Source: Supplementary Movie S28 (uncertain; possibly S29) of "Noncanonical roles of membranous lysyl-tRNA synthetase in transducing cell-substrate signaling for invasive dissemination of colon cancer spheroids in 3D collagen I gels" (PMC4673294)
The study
The authors embed spheroids of human colon cancer cells with different KRS levels in collagen I gels and film them, to test what KRS and the signalling proteins ERK1/2, paxillin and FAK do in cell behaviour at the spheroid edge.

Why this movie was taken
By its likely place in the series (S25 to S30), it belongs to a set comparing HCT116 spheroids, including KRS-suppressed (shKRS) clones stably transfected with ERK, paxillin or both. Which clone and construct is shown, or whether it is a control, is not known. Single greyscale panel, apparently transmitted light, with no fluorescent marker. Imaging began about 3 h after embedding. The printed clock runs from 00:00 to 001:05:59, read as days:hours:minutes (about 30 h); the frame interval is unclear. Scale bar 40 µm.

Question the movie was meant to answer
Do cells leave the spheroid and enter the surrounding gel under this condition, and how do the spheroid's shape and edge behave over time?

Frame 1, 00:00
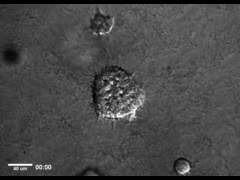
The spheroid is a compact ball of HCT116 colon cancer cells, about 85 µm across, held together by cell–cell adhesion and embedded in a mesh of collagen I fibres. Cadherin junctions hold such groups together; in HCT116, cells lacking P-cadherin cannot form spheroids (PMC5773514). Rim cells are thought to grip collagen through integrins. Paxillin and FAK at those adhesions, together with ERK signalling, help turn grip into protrusion and traction; a cell leaves when matrix pulling and loosened junctions outweigh cohesion. KRS, besides charging tRNA with lysine, is proposed to promote this signalling, so the experiment asks whether this clone, whose construct is unknown, can disperse into the gel.

About 3 h after embedding, the spheroid is still cohesive: its outline is rounded, its cells are packed too tightly to resolve individually, and none can be seen leaving. The rim is already engaging its surroundings, though. Short, fine spikes project around much of the edge, probably filopodia or thin protrusions, although some may be collagen fibres drawn against the surface. One thicker projection at the lower edge could be an early attempt at invasion or just an irregularity. Nearby, a smaller cell or cluster bears pointed protrusions, while another remains nearly round; both were separate from the start, so neither counts as escape.

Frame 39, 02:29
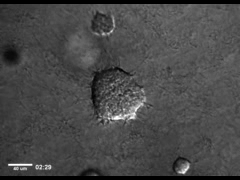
The spheroid's rim cells are holding and probing the collagen, but cohesion still dominates: no cell separates and the overall size hardly changes over two and a half hours. The outline becomes more angular, with nearly straight or slightly concave edges between spiky corners. This fits a contractile surface pulled taut between local integrin-based anchor points, although tension itself is not measured. Fine spikes appear, shift and disappear, with longer ones at the right and lower margins, so the cells keep sampling the gel without a cell body following.

The thick lower projection flattens into a blunt corner, which weakens its reading as early invasion. The coarse lumps over the spheroid blend into a finer texture, mostly in the first 90 minutes. Cells may be flattening and tightening their junctions, but a small focus shift could contribute. The neighbouring cluster loses its longest upper protrusion, and the once-round cell becomes slightly angular, so separate cells are also remodelling their edges without migrating appreciably.

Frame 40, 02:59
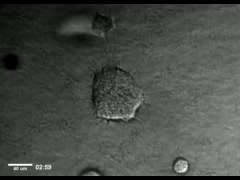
The spheroid's cells remain bound together: in this half hour no cell leaves and no cell body follows the fine spikes, which persist at the corners and along the upper-left rim. This one time point sits at a different focus from its neighbours, so finer changes in the rim cannot be read with confidence. The lower border looks nearly straight between two spiky corners and the lower-right border slightly concave, much as half an hour earlier. That still fits a contractile rim held at discrete adhesions, probably through actomyosin and integrins, but it is not new evidence of stronger pull.

The neighbouring cluster shows a pointed line below its lower side. A faint streak already lay in the same place, so this is probably an existing process or a collagen fibre brought into focus rather than a new contact. The small separate cell looks rounder, with a halo that also comes from the focus, so this does not show that it has given up its slight angularity.

The gel's fibres look fainter and smoother for the same reason, which is not evidence of collagen degradation or remodelling.

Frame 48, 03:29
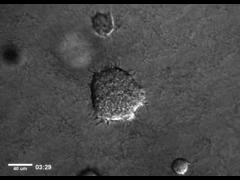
The spheroid's rim cells keep probing the collagen without giving up their hold on one another: no cell leaves, and the body stays about the same size. With focus restored, the rim looks much as it did an hour earlier: the border between the right and lower-right corners is still indented by about 5 µm, so its lumpy corners and small notch are not a new bulge. Fine spikes persist along the upper rim and at the lower-left corner, still with no cell body behind them.

The neighbouring cluster has rounded its lower side, which now bulges a few micrometres farther, and a long, thin edge or process runs up its far side. Its cells have probably spread a little along the gel on both sides, although the turnover of individual contacts cannot be timed across the change of focus. The small separate cell draws out a short, sharp point on its upper right, probably along a fibre lying there, which may be an attempt to grip the gel.

Collagen fibres look distinct again, supporting focus rather than matrix loss as the cause of their earlier fading.

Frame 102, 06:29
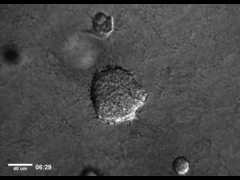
The spheroid's cells stay together through these three hours, with none escaping, but the rim is becoming less uniform. The right and lower-right corners sharpen into pointed tips, with thin protrusions at the lower one, while the border between them deepens from an indentation of about 5 µm to about 7 µm. Focus is steady, so this is a real change of shape. Rim cells there are probably gripping collagen at the two tips while actomyosin tension holds the stretch between them inward. The lower border rounds outward by a few micrometres, and the long spikes on the upper rim and lower-left corner shorten, suggesting that probing is shifting from thin contacts around the edge toward these corners.

The neighbouring cluster builds a pointed lower process from about 04:29, which by now sweeps sideways as a long thin extension, so at least one contact lasts for hours. A rounded body is now distinct at its top, perhaps one cell rounding up; division is not visible. The small separate cell pulls up a blunt peak between about 04:29 and 05:29, then rounds again by 05:59, so it too probes briefly without moving away.

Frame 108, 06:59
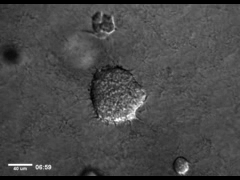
The spheroid's rim cells ease back from their two gripping corners, and none escapes. The right tip, which stood out at 06:29 as a small lobe set off by a crease, is now blunter and blends into the body. The border below it is a little less concave, and the lower-right corner has lost some of its pointed flare. Local adhesions probably slipped or protrusion slackened, letting cortical tension and cell–cell cohesion smooth the bulge. Several thin spikes now point down from the lower border, which weakens my suggestion that probing was concentrating at the corners.

The neighbouring cluster reshapes more. Its rounded upper body is now longer and lies beside the rest, with a bright cleft running down from the top between two lobes. This looks like cells shifting against each other along a shared boundary; a division cannot be excluded, but none is visible. Its long lower extension persists, so that contact is relatively stable. The small separate cell stays round and in place.

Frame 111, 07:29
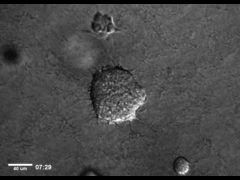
The neighbouring cluster's cells now grip the gel on two opposite sides. A thin, pointed process has grown from the lower corner facing away from the long extension, reaching roughly 8 µm into the collagen within half an hour, while the older extension stays in place. Integrin adhesions at both ends would probably put the cluster under two-way tension, which could explain why it reshapes without travelling. The bright cleft between its upper lobes has disappeared, and the bodies look like one lumpier mass. The cells have probably pressed back together or shifted over each other, so the cleft gives no support for a completed division.

The spheroid's cells remain cohesive and none escapes. The right tip is still a blunt lobe, and the border below it stays indented, so the easing at the corners has not gone on to full rounding. The spikes along the lower border and at the lower-left corner are shorter, consistent with brief probing rather than sustained invasion. The small separate cell is unchanged.

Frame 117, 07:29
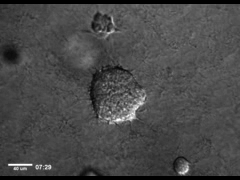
The clock still reads 07:29, so this is the same recorded moment shown again, and no biological time has passed. The spheroid's blunt right lobe, indented lower-right border and rim spikes, the neighbouring cluster's two opposed processes and the round separate cell are all unchanged. This stillness therefore cannot be read as the cells pausing, as their adhesions stabilising or as added evidence of cohesion. Whether the cluster's new process lasts, and whether the spheroid's rim cells renew their pull at the corners, has to wait until the clock advances.

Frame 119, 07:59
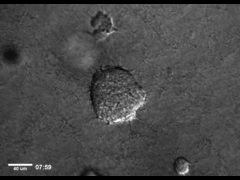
The neighbouring cluster's cells are spreading a broader front into the gel. Between its two opposed processes, the lower side has become a thin, sheet-like lobe whose tip has shifted roughly 12 µm, mostly sideways and about 7 µm toward the spheroid. The opposite flank of the body has become more indented. A lamella-like protrusion, probably driven by actin assembly and held by new integrin adhesions, may be filling the space between established grips. Both processes persist, so the newer one has lasted at least half an hour, though it may be shortening. The main body hardly moves, so this is reshaping, not migration.

The spheroid's cells remain cohesive and none escapes. A few distinct spikes stand along the top, which fits continued turnover of probing contacts. The right lobe and the indented border below it persist, so tension and grip there have not visibly shifted. The interior texture looks finer, but focus could explain that. The small separate cell stays in place, now with a clearer point on the side where a fibre lies, so it keeps at least one possible grip on the gel.

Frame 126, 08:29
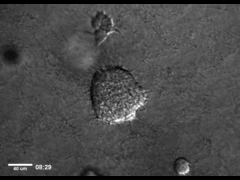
The neighbouring cluster's cells push their thin lower sheet about 5 µm farther into the gel, toward the spheroid. It is now a sharp wedge, with a nearly straight free edge between its tip and the opposite process. Such a taut edge suggests actomyosin tension between adhesions at the two ends, with actin assembly probably advancing the tip. The flank indentation I described at 07:59 has partly filled, and the wedge's base looks thicker, so cell material may be following the protrusion. The upper body stays in place, however, so this is still elongation rather than migration. The older sideways extension persists.

The spheroid's cells at the right lobe resume probing: several fine spikes now fan out from a tip that was smoother half an hour ago. The indented border below persists, and no cell body follows the spikes. A dark patch at the upper-left shoulder, which has been growing since about 06:59, is now set off by a crease. As it has lasted more than an hour at steady focus, it is probably a rim cell changing shape. No cell escapes, and the small separate cell stays in place and nearly round, with a short point on one side.

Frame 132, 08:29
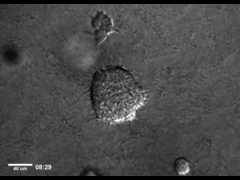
The clock still reads 08:29, so this is the same recorded moment held on screen and the cells have had no time to act. The neighbouring cluster's wedge and its two flanking processes, the spikes fanning from the spheroid's right lobe, the indented border below that lobe and the round separate cell are all unchanged.

This stillness says nothing about whether adhesions have stabilised or the wedge has stopped advancing. It also cannot settle whether the creased patch at the spheroid's upper-left shoulder is a rim cell changing shape or a focus effect. The next recorded time point can test two things: whether the cluster's upper body follows its wedge, which would turn elongation into migration, and whether the right lobe's spikes retract like earlier ones or draw a cell body outward.

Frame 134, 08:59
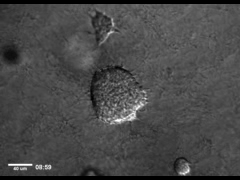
The neighbouring cluster's cells are spreading over their grips rather than following the wedge. The wedge tip has hardly advanced since 08:29, but its base has thickened and the indented flank has filled, so the lumpy mass is now a flatter, angular, roughly triangular body. Cell material has probably flowed into the space between established adhesions, with cortical tension straightening the edges. The rounded upper bodies have given way to a pointed top with a small knob and short processes at one corner, so the cluster also pulls or probes away from the spheroid. With the upper end still in place, this remains spreading, not migration.

At the spheroid's right lobe, most of the fanned spikes have shortened, leaving a blunter, squared front that has not clearly advanced. That probing therefore drew no cell body outward. The indented border and the thin process at the lower-right corner persist, and no cell escapes. The dark patch and crease at the upper-left shoulder are still there, which favours a rim cell reshaping within the group over a passing focus effect.

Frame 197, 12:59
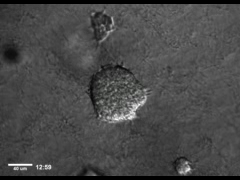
The spheroid's right lobe makes its strongest push yet, then relaxes without releasing a cell. Over the first 90 minutes its blunt front sharpens into a point, with spikes reaching roughly 8 µm farther into the collagen. By about 11:59 the cell body behind has rounded back to about where it began, leaving a few longer, stouter spikes. Actin-driven protrusion and integrin grip probably outran cortical tension for a time, but could not overcome cell–cell cohesion. The dark shoulder patch fades by about 09:59, so the cell there has probably settled back in line. The top rim also carries fewer, more distinct spikes, perhaps longer-lived contacts. The indented border persists but is slightly softer, and the spheroid does not spread.

The neighbouring cluster loses its sideways process by about 10:29, so that grip was not permanent. Its lower end then blunts into a short sideways foot until 12:29 and regains a thin point, while a process at its top corner lengthens and shortens again. Its cells keep swapping grips, and the cluster pulls in rather than migrating. From about 10:59 the small separate cell becomes uneven, with bright lobes parted by a cleft and short projections on the opposite side; this may be renewed probing or blebbing.

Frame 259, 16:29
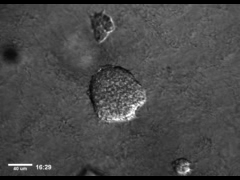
The spheroid's rim cells are withdrawing their probes, leaving cohesion and cortical tension to dominate the edge. The stout spikes on the right lobe shorten and are gone by about 14:29, leaving a blunt front. Those along the top shrink more gradually until the rim is almost smooth. This corrects my suggestion that they might be longer-lived contacts: they lasted hours at most and drew no cell outward. Rim cells have probably reduced actin-driven protrusion or lost integrin grip, though neither is measured. The lower-right corner still holds its point, and the border above it stays indented by about 5–6 µm, so anchorage has not vanished everywhere. A few short projections also remain on the left rim. The spheroid neither spreads nor releases a cell.

The neighbouring cluster loses the thin point on its lower wedge by about 15:29 but keeps short processes at its top. A smooth, rounded lobe now stands out on its flank, probably a cell bulging as the cluster pulls in. The small separate cell stays in place, its edge still irregular.

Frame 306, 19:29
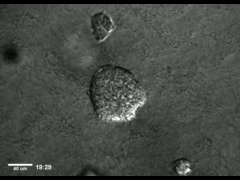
The spheroid's cells settle further into a cohesive, quiet state: none escapes, the body keeps its size, and the rim rounds smoothly over most of its circumference. The right lobe sharpens briefly around 16:59, but is blunt again by 17:29. The thin point at the lower-right corner becomes less distinct by 19:29, so even this remaining anchor may have weakened. The indentation between them persists at about 5 µm, perhaps because the cells there have set into that shape or some grip remains. A shallow crease stays at the top throughout and may mark a boundary between rim cells. A small bead-like projection also stays on the left rim without drawing a cell outward.

The neighbouring cluster's cells also withdraw, shedding their top processes over the three hours. The rounded flank lobe flattens into a small corner above a nearly straight lower edge, suggesting cortical tension across the cluster. By 19:29 a bright line crosses its interior toward the flank, probably a boundary between cells. The small separate cell stays in place and keeps its uneven outline. Protrusion has therefore declined in the spheroid and the cluster, perhaps through lower actin or adhesion activity, but the movie cannot tie this to KRS, ERK or paxillin.

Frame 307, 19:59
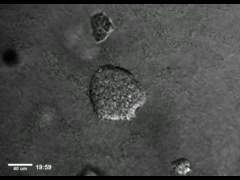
The spheroid's cells stay in the same cohesive, low-protrusion state: over this half hour none escapes, and the body keeps its size and position. This time point was recorded at a slightly different focus, so small edge changes need caution. The lower border looks more ragged, with short projections beside the lower-right notch, and the notch itself looks sharper. Such details at the limit of resolution may only have come into view, and they do not show that rim cells have resumed probing. The shallow crease at the top is harder to see, which for the same reason does not mean that rim cells have closed it.

In the neighbouring cluster, bright lines separate several compartments more clearly. One of them was already visible half an hour ago, so they are probably existing borders between cells in contact rather than a rearrangement. No long process regrows. The small separate cell stays in place, still uneven along one side.

The gel's altered brightness and texture reflect illumination and focus, not visible matrix remodelling.

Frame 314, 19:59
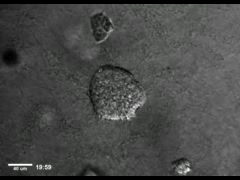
The clock still reads 19:59, so this is the same recorded moment held on screen, and the cells have had no time to act. The spheroid's ragged-looking lower border, the notch near its lower-right corner, the small bead on its left rim, the compartments in the neighbouring cluster and the small separate cell are all unchanged.

The stillness is therefore no further evidence of cohesion or of low protrusive activity. It also leaves two questions from this time point open: whether rim cells along the lower border are really probing on a small scale, which would show as projections that lengthen or turn over once focus is restored, and whether the cluster's bright dividing lines stay visible, as lasting cell–cell boundaries should. Both need the clock to advance.

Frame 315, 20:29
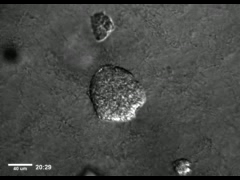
The spheroid's rim cells look almost exactly as they did at 19:29, so the hour has passed with no measurable change in the group. With focus restored, the lower border is smooth again up to the lower-right corner, which means the ragged edge at 19:59 was largely a matter of focus and not a bout of probing. The crease at the top is visible again, so that possible boundary between rim cells persists. The notch is still about 5 µm deep. No cell escapes, and the body neither spreads nor shrinks; cohesion with cortical tension still sets the outline.

The neighbouring cluster also matches its 19:29 shape, including its lower end, so there is no sign that it contracted. Its bright internal lines remain visible at the ordinary focus, which supports reading them as borders between a few cells held in contact. The small separate cell is nearly unchanged and stays in place, its edge still uneven.

Fibre-like texture stands out again beside that cell because focus has returned, so this does not show that the cell is pulling collagen.

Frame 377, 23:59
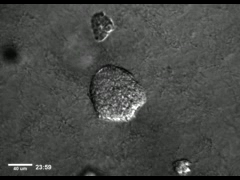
The spheroid's rim cells are slowly evening out their edge. The indentation at the lower right eases slightly, from about 4.6 to about 4 µm, mostly in the first half hour, and then holds. Local adhesion or tension there has probably relaxed a little without letting go, leaving a gently concave border. The upper-right border also straightens, making the right lobe look more angular without advancing. The crease at the top remains until about 22:59 and then smooths out, so rim cells are probably closing up there. No cell escapes, and the overall size holds to within a micrometre or two.

The neighbouring cluster extends a short point from its flank around 21:29–22:59, then mostly withdraws it. The bright lines inside it persist through these hours, which supports lasting borders between a few cells that stay in contact. A ring-outlined body about 9 µm across stands out by 23:59, perhaps a rounded cell or a vacuole; division is not visible. The small separate cell stays in place.

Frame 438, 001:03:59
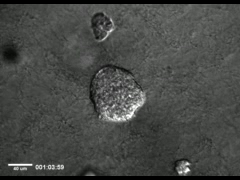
The spheroid's cells continue evening out their edge, and after about 28 h none has entered the gel. The right lobe loses its angular tip, drawing back by only a micrometre or two as the upper-right border bows outward into a smoother curve. The bead on the left rim, which stood out for hours, fades and is barely visible by the end, so that contact also drew no cell outward. Rim cells are probably losing local grip while cortical tension and cell–cell cohesion round the surface. A shallow concavity and a tiny point remain at the lower right, so smoothing is incomplete there. Overall size hardly changes.

In the neighbouring cluster, the ring-outlined body loses its distinct outline, leaving its identity unresolved. The bright internal lines remain, and a small indentation separates the flank from the lower lobe, perhaps cells rounding beside one another. The small separate cell keeps its cleft, uneven form with no measurable change in outline and does not travel.

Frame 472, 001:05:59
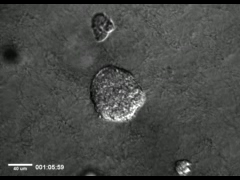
The spheroid's cells end the recording, after about 30 h, still as one cohesive group, with none in the gel, but the right lobe is reshaping again. From about 04:29 on the final day, a coarse, bright patch builds inside the lobe. By the end a crease sets it off from the body, with a slight dent in the border above it, so the rounding I described at 001:03:59 was not final. One or a few rim cells are probably bulging or shifting against their neighbours, much as at 06:29. The lobe's tip hardly advances, so this is rearrangement within the group rather than invasion. The lower-right concavity shallows further, consistent with relaxed local grip or outward bulging there.

The neighbouring cluster's flank corner becomes slightly more pointed, and the small separate cell stays in place. Under this condition, cells probe and reshape the edge without dispersing. Without the clone's identity, that cannot be assigned to KRS, ERK or paxillin.

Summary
This HCT116 spheroid behaves as a cohesive body whose rim cells test the collagen while their neighbours hold them back. Integrin grip and actin-driven protrusion probably draw the rim out, and actomyosin tension with cell–cell adhesion smooths it, though neither was measured, and the gel texture beside the rim mostly shifts by no more than about a micrometre. At 00:00 fine spikes surround a compact ball. By 06:29 two pointed corners flank a border indented by about 7 µm. Spikes fan from the right lobe at 08:29, and its strongest push, about 8 µm, peaks near 10:29 and has relaxed by about 11:59. The spikes then withdraw, leaving most of the rim smooth by 19:29. The indentation shallows slowly, to about 4 µm by 23:59 and under 3 µm at the end, when a creased lobe appears at the right.

The neighbouring cluster shows greater reach: it grows a long sideways process, then a wedge toward the spheroid (07:59–08:59), before pulling in without migrating; from 19:29 lasting lines inside it suggest a few cells in contact. The small separate cell stays in place, probing briefly at first and becoming uneven from about 10:59.

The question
For this spheroid, the movie answers clearly: no cell visibly leaves it or enters the gel over about 30 h. It stays about 83–94 µm across, and its edge goes from spiky to mostly smooth, with a softening lower-right concavity. Protrusions form but no cell body follows them out. The neighbouring cluster and single cell were separate from the start, so they are not escapees. By file order, the parental HCT116 movie (S1) shows strands and cells pushing out by 12 h, while shKRS2-1 groups (S2) stay largely compact, so this spheroid's cohesion is not simply what the assay always gives. Uncaptioned movies on either side of this one also spread widely.

The wider question is answered only partly. The clone and construct are unknown and there is one spheroid in one focal plane, so escape above or below could be missed and nothing can be assigned to KRS, ERK or paxillin. Two time points (02:59 and 19:59) were recorded at another focus, so edge details there are unreliable.

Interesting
1. Protrusion declines in both the spheroid and the cluster between about 14:29 and 19:29. A shared cause, such as medium depletion or changing adhesion signalling, is possible; so is coincidence. Confidence is moderate for the decline, low for a shared cause. Test: replace the medium mid-movie, with actin and paxillin reporters.

2. The spheroid's outline area rises by roughly 10–20% in the first 10 h, holds, then falls by roughly 5–12% after about 19 h. Flattening or growth followed by compaction could explain this. Volume doubling would widen a sphere by about 26%, far more than the net change, so proliferation may be low, balanced by death, or hidden in depth. Confidence is moderate for the time course, low for the cause. Test: three-dimensional imaging with EdU and cleaved caspase-3.

3. The single cell turns from smooth to lobed and cleft from about 10:59, and its outline ends about a tenth smaller. This could be renewed probing, blebbing or early death. Confidence is moderate for the change, low for its meaning. Test: a membrane marker with annexin V and a viability dye.

